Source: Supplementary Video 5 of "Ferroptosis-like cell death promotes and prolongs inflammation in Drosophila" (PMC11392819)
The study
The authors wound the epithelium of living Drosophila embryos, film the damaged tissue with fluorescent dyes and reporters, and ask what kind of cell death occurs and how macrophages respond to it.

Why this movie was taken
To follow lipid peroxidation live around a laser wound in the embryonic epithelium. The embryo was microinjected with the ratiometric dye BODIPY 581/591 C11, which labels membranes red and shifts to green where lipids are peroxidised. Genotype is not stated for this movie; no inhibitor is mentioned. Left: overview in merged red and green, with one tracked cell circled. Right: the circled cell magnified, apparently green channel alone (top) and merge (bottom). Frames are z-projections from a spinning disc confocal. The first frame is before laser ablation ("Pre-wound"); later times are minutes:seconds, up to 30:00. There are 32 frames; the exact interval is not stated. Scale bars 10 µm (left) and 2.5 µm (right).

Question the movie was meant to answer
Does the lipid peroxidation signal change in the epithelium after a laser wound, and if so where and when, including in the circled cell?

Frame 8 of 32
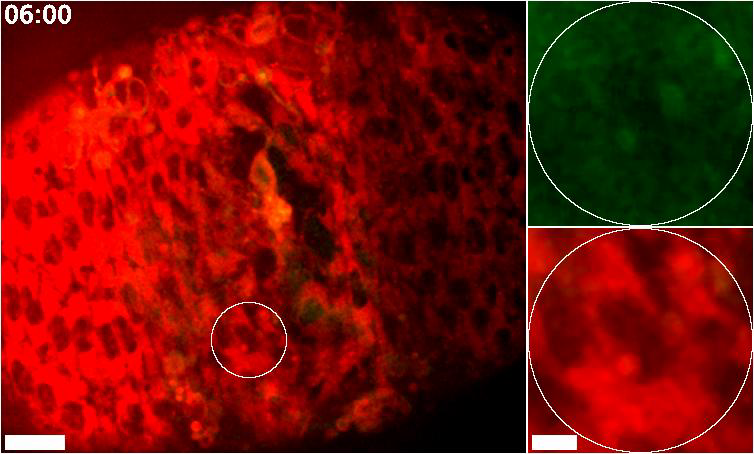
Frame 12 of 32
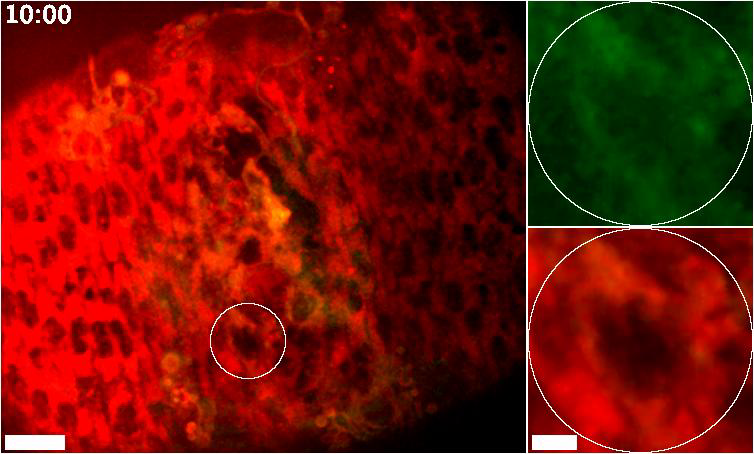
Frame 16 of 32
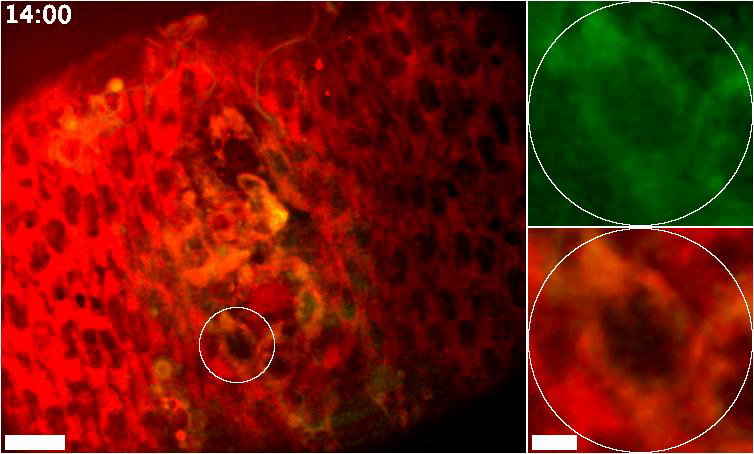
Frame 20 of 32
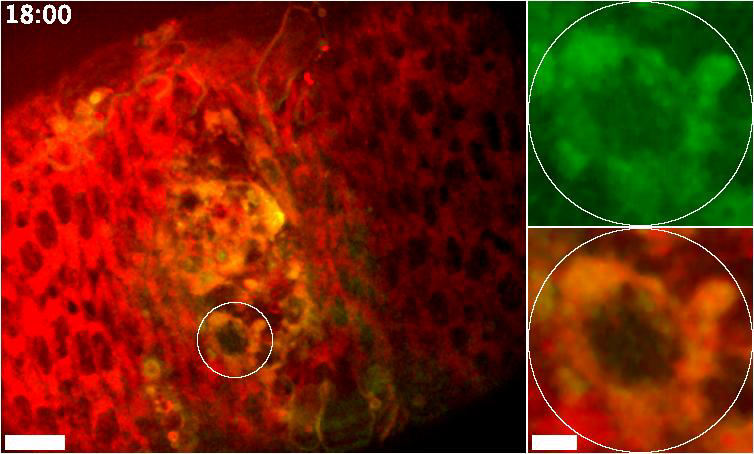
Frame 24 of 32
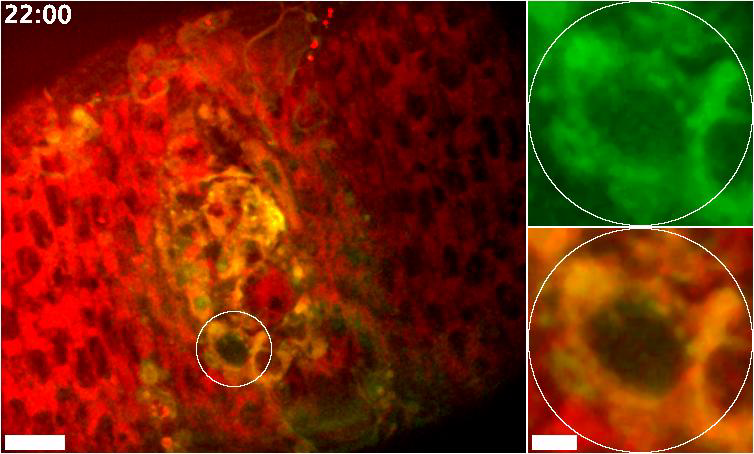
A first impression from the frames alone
Peroxidation may spread outward from an early seed at the gap edge and not start everywhere at once. Seen: bodies at the gap edge gain oxidised dye from about 4 to 6 min, tissue next to them is clearly oxidised by about 10 to 13 min, and the circled cell, roughly 20 µm from the bodies, passes its pre-wound level at about 13 min and rises most steeply at 15 to 16 min. The brightest corner of the later mass lies about where the early bodies were. Known: in cultured cells ferroptosis can spread between neighbours as a wave at micrometres per minute. Inference: the order and distances allow such a spread here, by contact, released iron or diffusing oxidant. Independent delays set by each cell's laser dose would also fit, and only one cell is magnified.

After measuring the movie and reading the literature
Oxidation timing is staggered; outward spread undecided
In one laser-wounded fly embryo, oxidised fats brighten first in a body at the gap edge and about ten minutes later in a cell roughly 20 µm away, but this movie cannot tell whether the oxidation spread from that body or simply came earlier in the more damaged middle of the wound.

First, what is missing. Whether peroxidation spreads from an early seed needs onset in separate cells against measured laser dose, more embryos, and iron chelation or a radical trap. None can be had from this movie, and the one separating test that could be run did not decide. The cause is untested.

What is seen, in one embryo: after the wound, a bright body at the edge of the first gap gains oxidised dye from 70 at 3 min to 121 at 7 min and stays the brightest corner. The circled cell, 21-22 µm away, is at 2-3 until 9 min, regains its pre-wound level between 10 and 13 min and rises most steeply at 15-16 min. Of the half of wound tiles that cross threshold first, 14 of 20 or 16 of 21, depending on registration, are nearer the body than the median.

Two things weaken the order. The body was already bright and red-saturated at time zero, with green 45, so its early onset is partly brightness. And the steep rise of the cell falls on a jump shared with low-signal tiles.

Does the order mean spread? Early tiles are also nearer the wound centroid, in 16 of 20 or 15 of 21. The body is only about 12 µm from that centroid, and the two distances correlate. Correlations of onset with each are close, and all six bootstrap intervals of the difference include zero. With the centroid controlled, the seed term is 0.18-0.35: it exceeds the graded-dose simulation in 2 of 6 comparisons, and falls within the range of a 4 µm/min wave in 5 of 6. That counts for the wave more than my first simulation suggested. Against it, sites from 10 to 23 µm along the line to the cell cross the lower threshold together at 14-16 min, and a round red body between them stays almost unoxidised.

I conclude that onset is staggered, earlier near the middle and the body than at the far rim. Graded injury with local delays is the simplest account, at about 50%; spread from the body is possible, at about 20%.

The paper already reports and plots the delay, and its Fig. 2b shows interior signal before a late edge cell. I found no onset-distance analysis or claim of spread there. Contact-dependent spread is established in cultured cells, so what is left as new is a description in one wound. Killing one cell by UV and following rings of neighbours, with and without iron chelation and with a light-only control, would decide.

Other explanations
1. Outward spread from the early body by contact, iron or oxidant (about 20%). For: order and distance; residual seed term above, inside the 4 µm/min wave range in 5 of 6 comparisons; spread known in culture; Fig. 2e shows non-irradiated surrounding cells rising to about 1.5-fold within 5 min of single-cell UV, though light or dye effects could do that. Against: centroid ties in the data, almost flat timing over the last 10 µm, an unoxidised body between them.

2. Several central foci, or spread from the middle (about 15%). For: best-fitting origins usually lie 6-9 µm from the body toward the centre (up to 17 µm in some variants); tissue left of the body brightens as a patch at 10-13 min. Against: cannot be separated from graded dose here.

3. Display and optics as the main cause (about 15%; a contributor in any case). For: clipped black level, saturated red, shared jumps at 10 and 15 min, bright places crossing fixed thresholds first (final level vs green-60 time, rho −0.54 in the two-point frame). Against: with each tile scaled to its own final level, rho is still 0.41-0.50, above the simulated synchronous range (upper limit 0.23-0.25).

Tissue contraction moves debris and blurs all of these.

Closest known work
Nearest: PMC11947162 (passages opened). Optogenetically killed HeLa cells pass C11-detected peroxidation to adjacent untreated cells after a delay, needing contacts and extracellular iron. Same: C11 in neighbours, cell-diameter distances. Differs: chosen cells killed, so spread is separable from dose; culture.
PMC11639682 (passages opened): ferroptotic trigger waves about 5.5 µm/min over ≥5 mm in erastin-treated cells. Same dye; differs in primed culture and a long clean front.
PMC13503882 (passages opened): perspective; cites zebrafish wound lipid peroxidation as a long-range redox relay. PMC13440254 (passages opened): review. No Drosophila wound case in the passages returned by either.
PMC7898270 (zebrafish wound): not available.
PMC11392819 (source, opened): delayed onset, no propagation.

Left as new: only the onset-versus-distance description in one fly wound. Spread itself would be a new setting for a known process and is not shown.

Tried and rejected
- Claim that the centroid explains onset better than the body: dropped. All six bootstrap intervals of the difference include zero; the body frame favours the body in 2 of 3 measures.
- Claim that a 4 µm/min wave is excluded (from one simulation): dropped after 150 runs per model.
- Claim that both registrations agree: dropped.
- Simultaneous onset as the whole story: rejected for onset scaled to own final level.
- Green/red ratio: unusable, red saturated at the body and in up to 13% of pixels.
- Cell segmentation: not attempted; cell outlines are lost in the wound mass.
- Symmetry about the body: only 3 tiles clearly to its right, untestable.
- Better origins than the body: 2-14% of grid positions in most variants, 24% at worst, so the body is a good but not unique origin.
- Repeated frames: none.

